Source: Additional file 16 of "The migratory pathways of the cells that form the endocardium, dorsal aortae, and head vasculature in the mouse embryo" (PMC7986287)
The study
The authors use new Tal1 and existing Flk1 fluorescent reporter mice, with live and fixed 3D imaging, to ask where the cells that form the first blood vessels of the mouse embryo come from.

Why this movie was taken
To follow Tal1-positive cells over time in one live embryo, starting at about E7.5. The embryo is homozygous for Tal1-cerulean: cells expressing Tal1 also make a nuclear-localised cerulean protein, so bright spots report nuclei of Tal1-expressing cells. One channel is shown, with a dark red to yellow to white colour scale that appears to represent intensity. Light sheet volumes (2 µm z-steps) were taken every 11 min for 9 h 43 min and are shown as a single 3D rendering in a grid. The view turns 180° around the vertical (proximal-distal) axis, so the labels A (anterior) and P (posterior) swap sides; rotation is not embryo movement. The stage was moved during filming to keep the region in view. Clock at bottom right (h:min:s); scale bar 80 µm.

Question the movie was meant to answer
Where are Tal1-positive cells over time, and do their positions and arrangement change?

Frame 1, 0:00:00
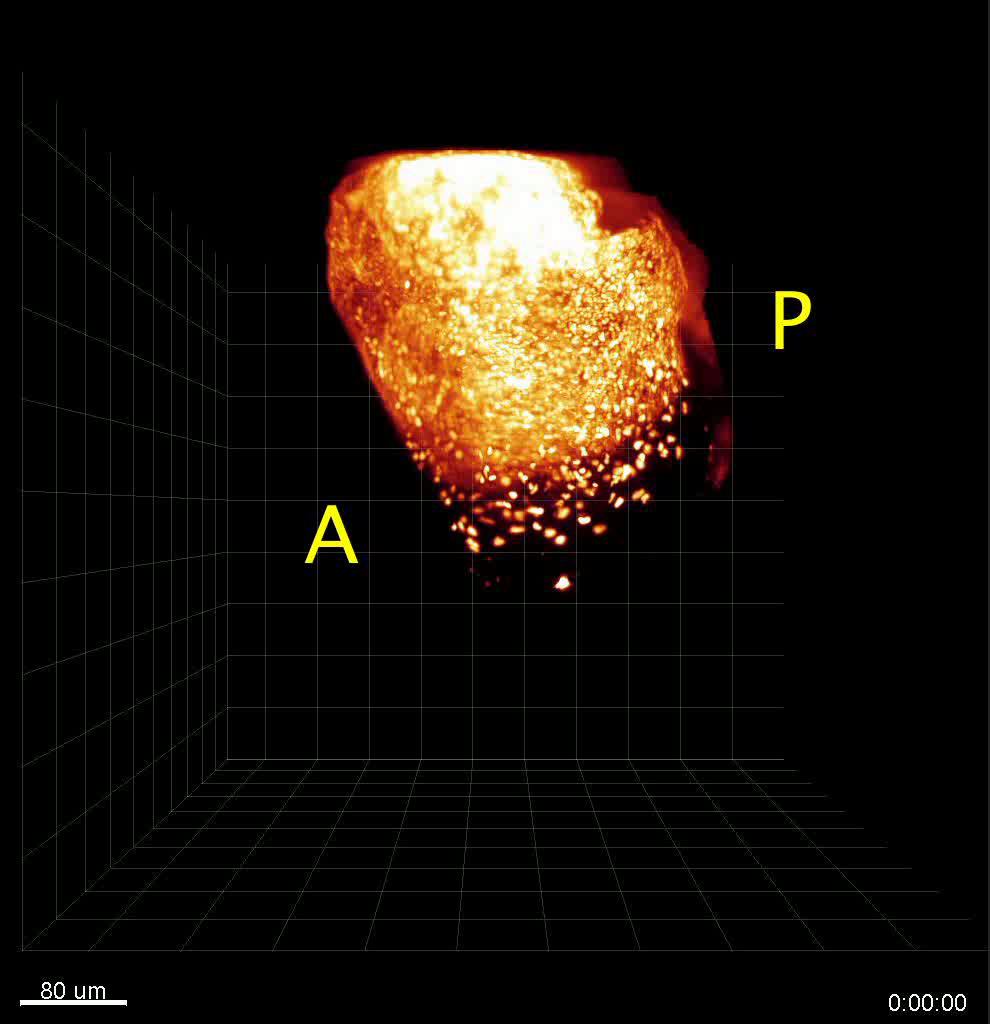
The mouse embryo at about E7.5 is a cup of tissue still finishing gastrulation. Mesoderm leaves the primitive streak on the posterior side and spreads both proximally, into the extraembryonic yolk sac, and around the flanks of the embryo proper toward the anterior. Tal1 is a transcription factor needed for blood formation and is also expressed in angioblasts, the endothelial precursors. From other work, yolk sac mesoderm switches it on first, forming the blood islands. The embryo's own first vessels, including the paired dorsal aortae and the endocardium, assemble slightly later. The open question is whether their founders migrate in from the yolk sac or arise locally in embryonic mesoderm.

At the start, Tal1 reporter is concentrated proximally, where crowded nuclei merge into a near-saturated mass, probably yolk sac mesoderm with forming blood islands; some of its diffuse glow may be scattered light or autofluorescence. Distally, this gives way to separate bright nuclei, more numerous posteriorly but also present toward the anterior. These are probably early angioblasts not yet arranged into visible cords. The embryo's distal portion is almost unlabelled, so few cells there express Tal1 detectably. One frame cannot separate migration from local activation; tracking individual nuclei is needed.

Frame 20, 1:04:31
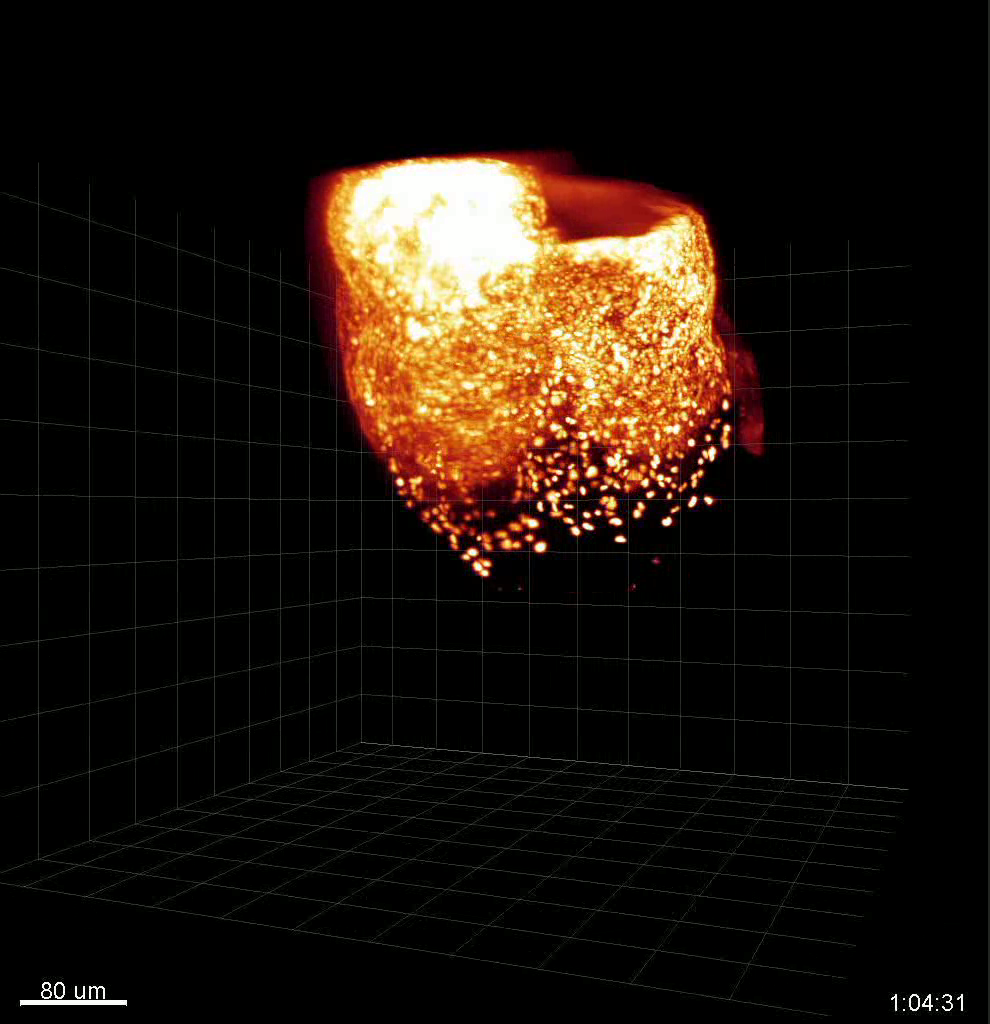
The Tal1-positive population keeps its overall arrangement through the first hour: a dense, very bright proximal domain, probably yolk sac mesoderm, grading distally into separate cells. Those distal cells still appear as individual nuclei with dark space between them, so any angioblasts among them have not yet joined into recognisable cords. Their distal limit moves only slightly, by about 10–15 µm, and the tip of the embryo stays almost unlabelled.

More separate nuclei are visible along the flank, but the turning view exposes that side and separates nuclei that previously overlapped, so this is not evidence of new Tal1 activation or migration. In E6.75 mouse gastrulae, mesoderm cells move at about 0.65 µm/min in the embryo and 0.45 µm/min in extra-embryonic tissue, but their meandering paths leave net shifts of only about 40 and 20 µm in 2.5 h (PMC6450669). Individual cells may therefore be moving a cell diameter or two within this stable pattern.

The isolated bright spot beyond the distal edge comes and goes, so it should not be counted as a pioneering angioblast.

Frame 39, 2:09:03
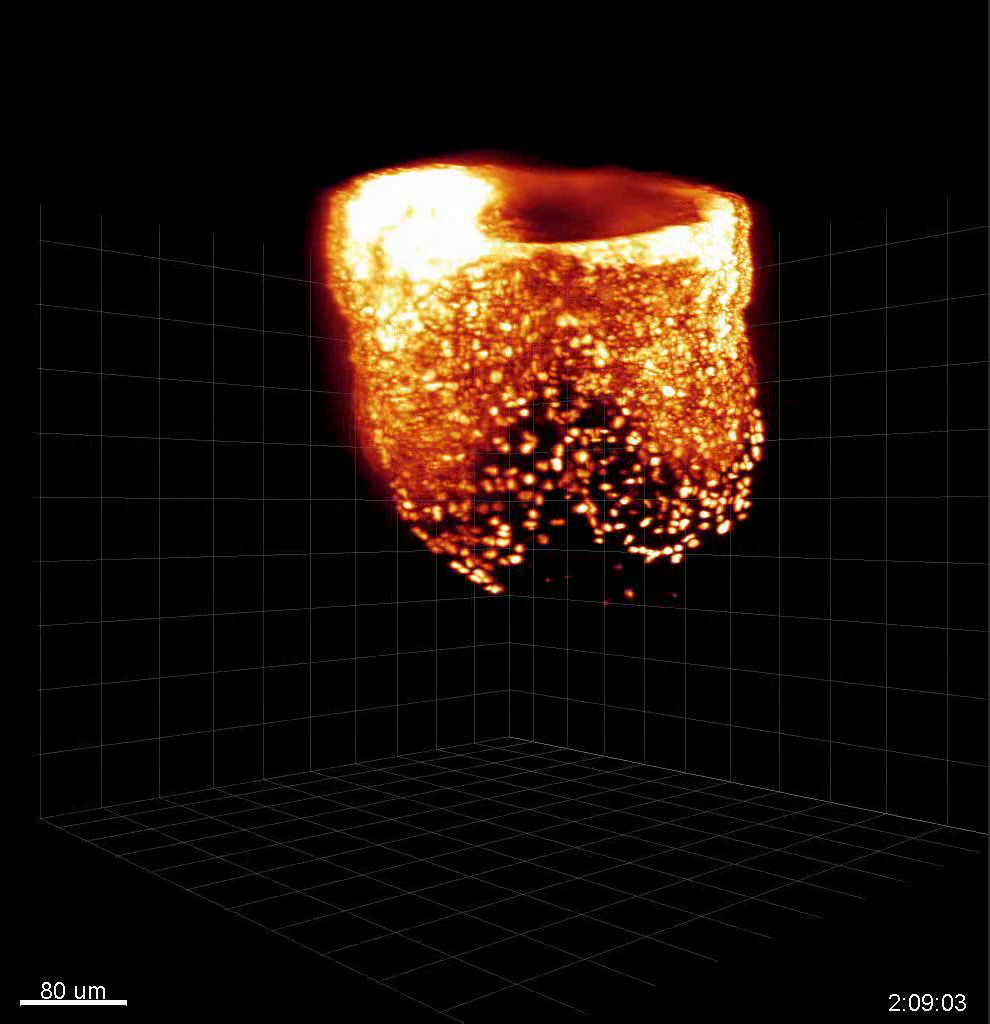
Tal1-positive cells in the distal zone remain mostly separate, but some at the distal margin now sit closer together. Late in the interval, several nuclei there form a short curved row that persists to the end, where earlier they were more scattered. This could be angioblasts beginning to line up end to end, a step that in other work precedes cord formation and lumen opening. However, the turning view could also bring cells at different depths into line, so the row needs to hold from other angles.

Tal1 cells are also unevenly distributed around the embryo: a sparsely labelled arch separates two denser flanks that reach farther distally. The arch is mainly being turned into view, so it is probably a regional difference in Tal1 expression rather than cells clearing out. The proximal domain stays dense, and crowding and rotation hide individual movements there.

The distal limit advances by roughly 20 µm. The authors' unrotated view of this same embryo (Additional file 17) shows a similar advance, so turning alone does not explain it. Cells they tracked down from the edge of the proximal domain have moved up to about 70 µm by now, which makes distal migration a likely contributor, with tissue growth possibly adding to it.

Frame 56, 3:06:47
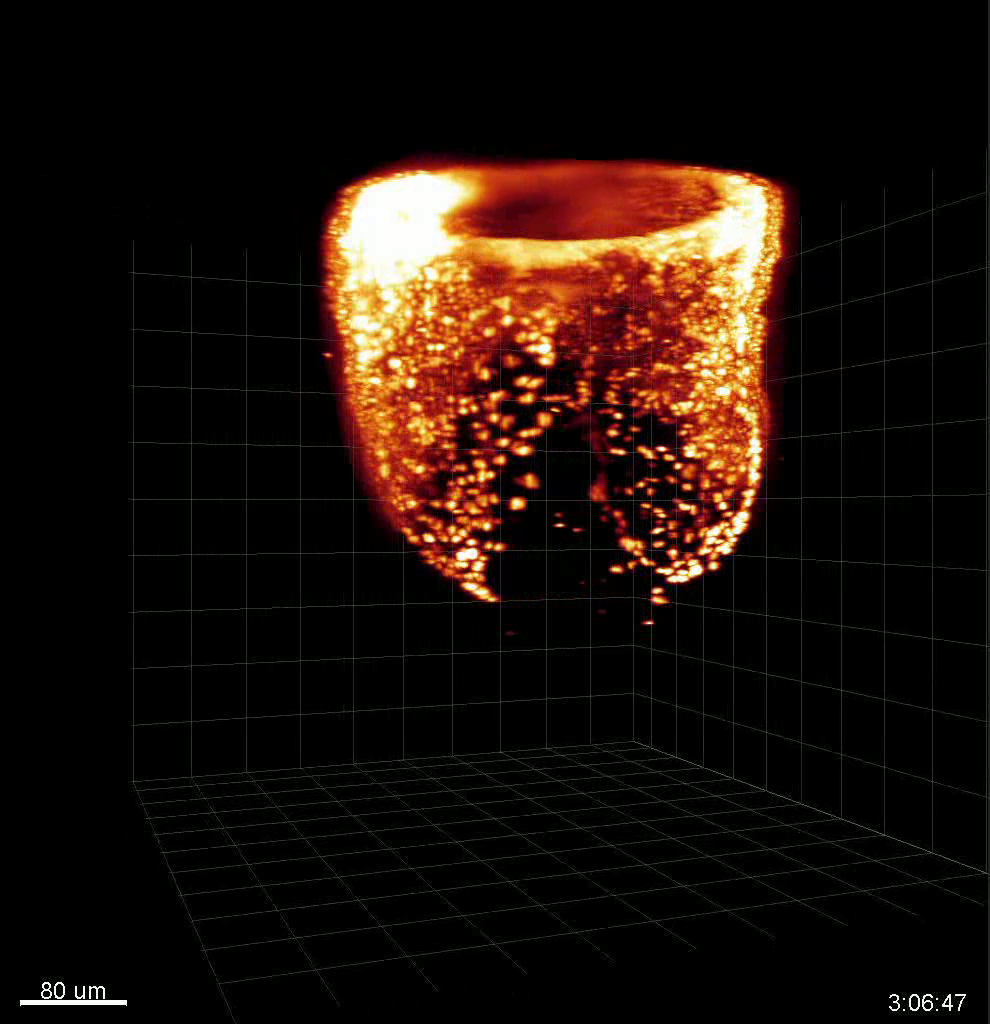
The Tal1-positive cells now appear as two flanking populations separated by a nearly unlabelled strip, which runs from the distal edge well up the embryo proper. This fits paired wings of mesoderm on either side of a midline whose cells express little detectable Tal1. In other work, the paired aortae arise from bilateral angioblasts. The strip opens steadily as the view turns, with the near and far flanks sliding apart and the nuclei that seemed to fill the arch coming to lie along its sides, so it need not mean that cells moved apart or lost Tal1.

The curved row does not stay single-file from the new angle: its nuclei become part of a thicker band along the flank's distal margin. It was therefore not yet a clear cord, though it may mark where marginal cells are gathering. Other distal cells remain mostly individual nuclei. A few spots just beyond the tip persist and may be Tal1 cells.

The dense proximal domain looks unchanged. Cells leaving it cannot be followed in this turning view, but the authors' tracks of the same embryo (Additional file 17) already run distally from its edge.

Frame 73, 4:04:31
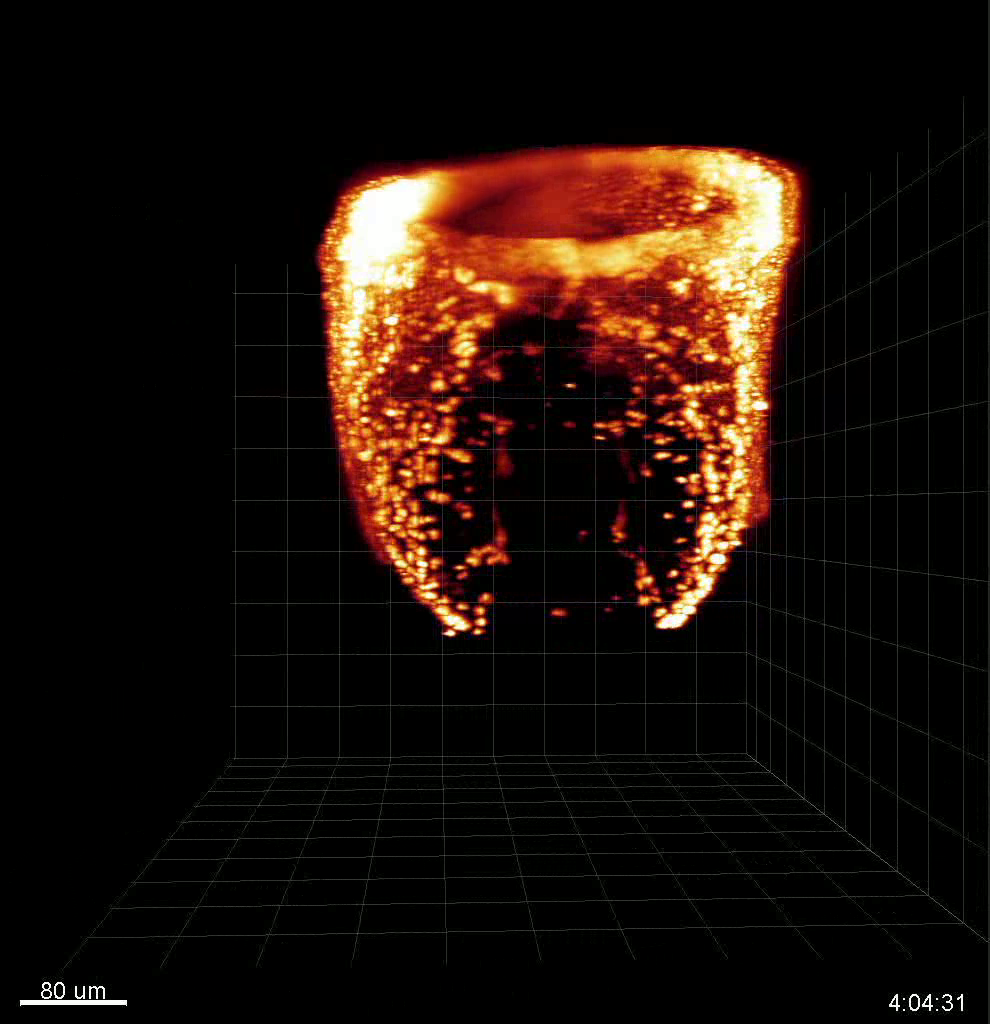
The Tal1-positive population is organised as two lateral wings, now seen nearly symmetrically on either side of an arch-shaped, largely unlabelled midline, probably the posterior one because the posterior side is turning toward us. The arch keeps its form as the view turns, and its proximal border of Tal1 cells joins the wings, which supports a real regional difference in Tal1 expression. Its widening can be explained by the changing angle, so it does not show cells retreating.

The wings reach about 25 µm farther distally than before, to about where stray spots lay. The authors' unrotated view of the same embryo shows the margin advancing at least as much over this hour, and a cell tracked there from the edge of the proximal domain has travelled about 150 µm by now, so migration is a likely cause; local Tal1 activation or tissue growth could add to it. The wings' dense tips and borders are viewed more edge-on, so the apparent crowding here need not mean assembly.

Just below the proximal domain, a short continuous band persists over the last half hour. It may be closely packed Tal1 cells, perhaps an early cord, or a tissue fold. Most distal nuclei remain separate, while faint streaks along the arch are not nuclear and are poor evidence for vessels.

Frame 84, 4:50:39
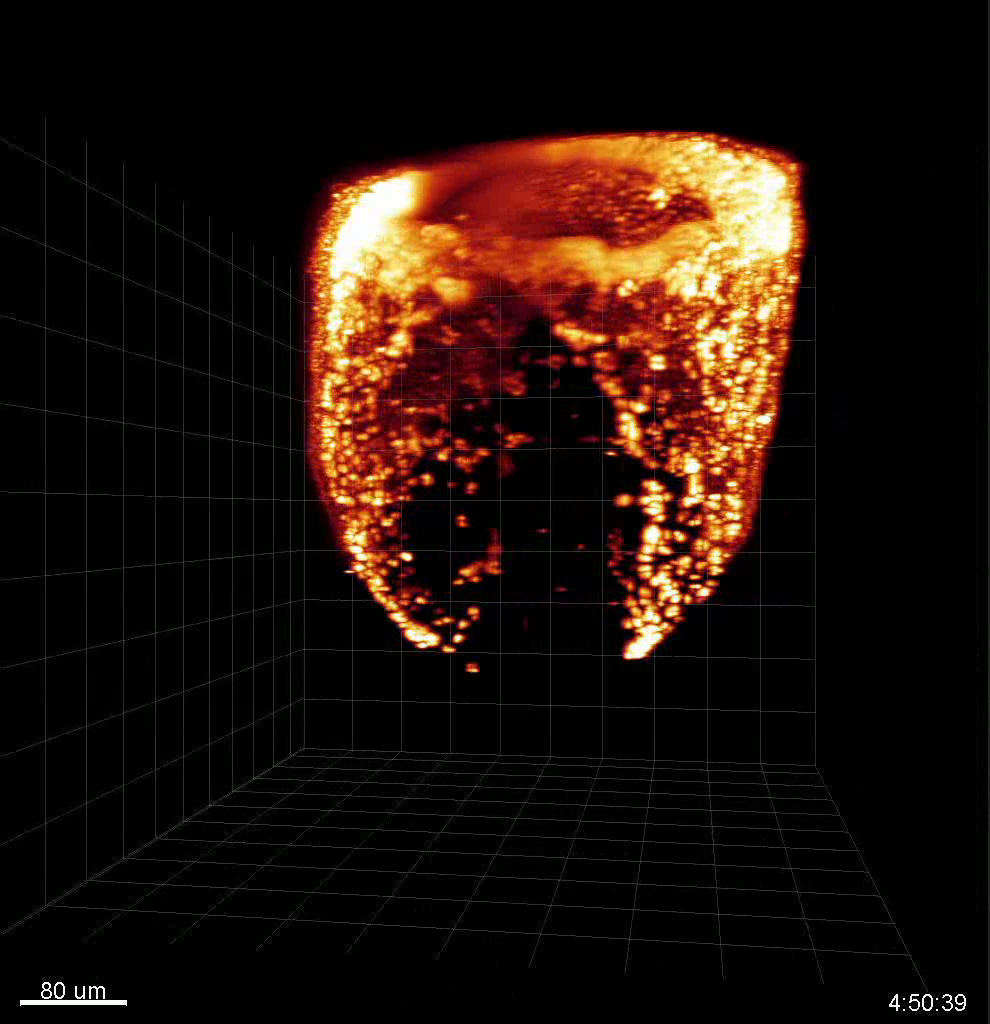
Tal1-positive cells along one wing's inner border now form a nearly continuous beaded line, running from the arch's apex partway down the midline strip, with closely spaced columns of nuclei farther distally. This row builds up over the second half of the interval and persists as the view turns, making it a better candidate than the earlier row for angioblasts aligning into a cord. However, rotation is bringing this border into view, so the alignment may already have existed, and separate nuclei cannot show cell contacts or a lumen. The opposite wing shows no matching line from this angle, but the authors' side view of that flank (Additional file 17) shows its distal margin gathering into a row at about this time, so alignment is probably happening on both sides.

The short band below the proximal domain has become a diffuse patch rather than a chain of nuclei, weakening the early-cord reading. Both wing tips lie about 20 µm farther distally, and spots persist just beyond one. The same side view shows a comparable advance without rotation, with tracked cells coming down the flank from the edge of the proximal domain, so perspective is not the main cause. The labelled region also looks taller overall, so growth may contribute alongside migration.

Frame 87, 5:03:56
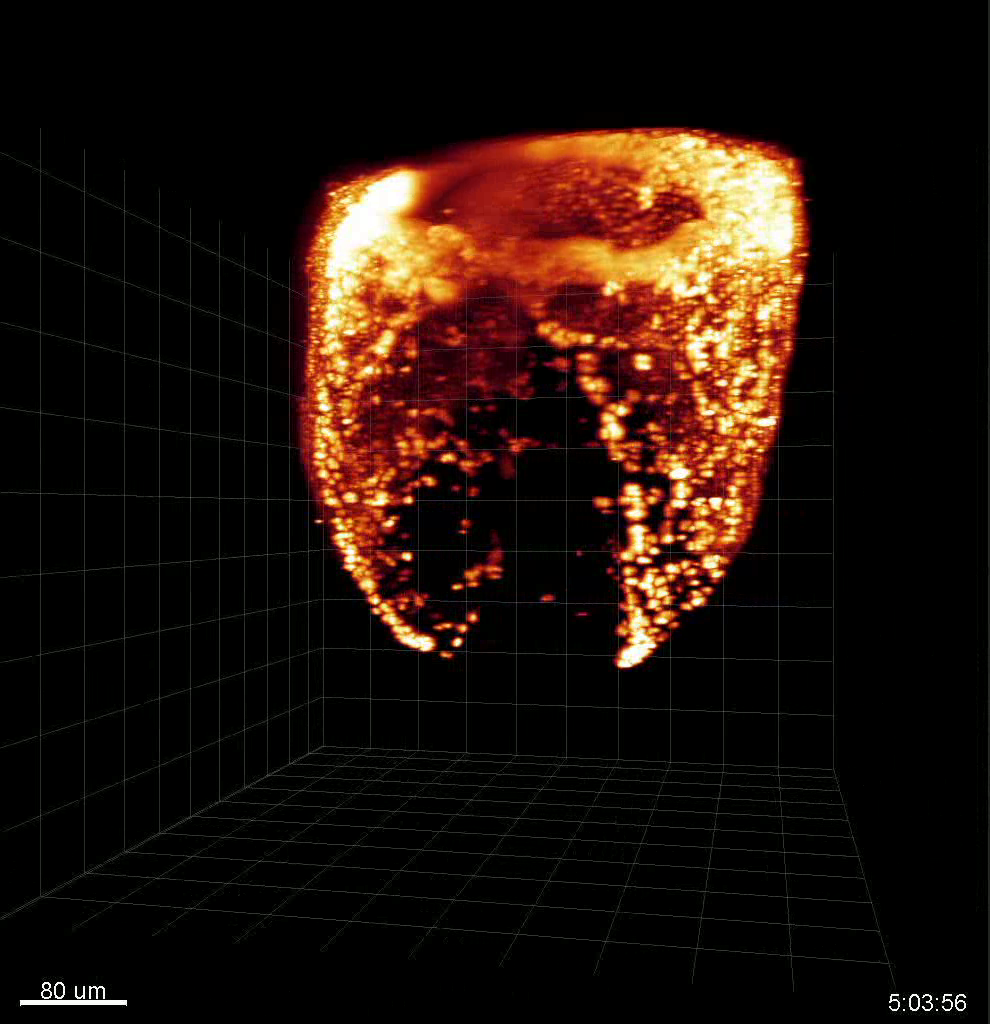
The beaded line of Tal1-positive nuclei along one wing's inner border holds into another recorded volume, strengthening the case for angioblasts aligned in a row. It now resolves more clearly into single nuclei, with darker space on its lateral side. A second short row runs sideways from the arch's apex, giving the border a branched look. These details appear abruptly between successive views, more than the slight turn alone would produce, so some cell rearrangement is probable, although a small embryo shift could contribute. A gap still separates the line from the distal column, and nuclear label cannot show whether cells touch or enclose a lumen.

The distal tip of this wing lies several micrometres farther distally, while the other tip barely changes. That is too small and uneven to show migration. The spot beyond the other tip has disappeared, so it was not a reliable sign of an advancing Tal1 cell. The dense proximal domain is otherwise steady.

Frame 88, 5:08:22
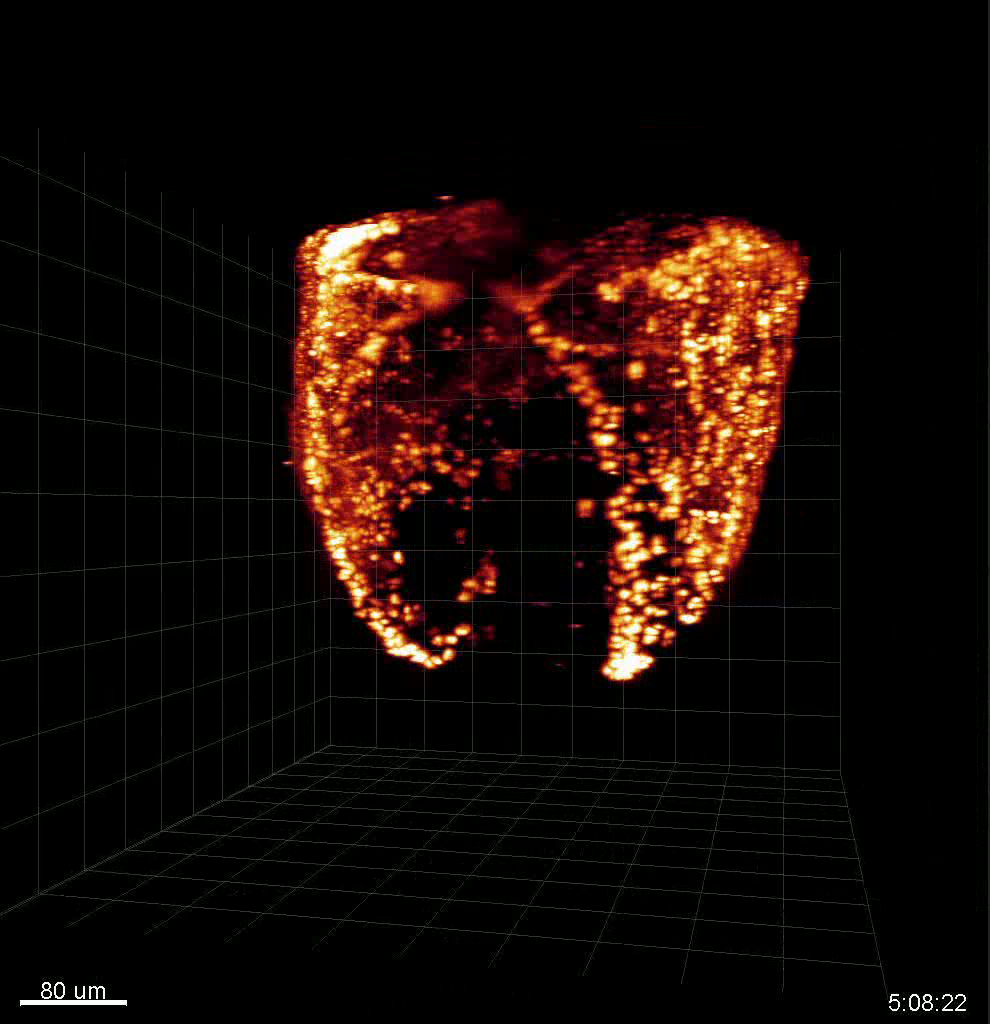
The Tal1-positive yolk sac mesoderm has almost certainly not disappeared. Most of the dense proximal domain vanishes within about four minutes along a blunt upper edge, far too fast for cells to leave or for a stable nuclear reporter to decay. The stage shift has most likely put it outside the imaged volume, so any later exchange of cells between yolk sac and embryo will be harder to see.

The row of Tal1-positive nuclei along one wing's inner border persists and now reads as a more continuous string up to the arch's apex, strengthening the case for aligned angioblasts. Loss of overlying proximal glow may account for some of that clarity. The sideways row from the apex is fainter, so the branched look is less certain. A small gap still separates the string from the distal column.

Both wing tips sit roughly 10 µm farther distally, a shift that repositioning could produce without migration.

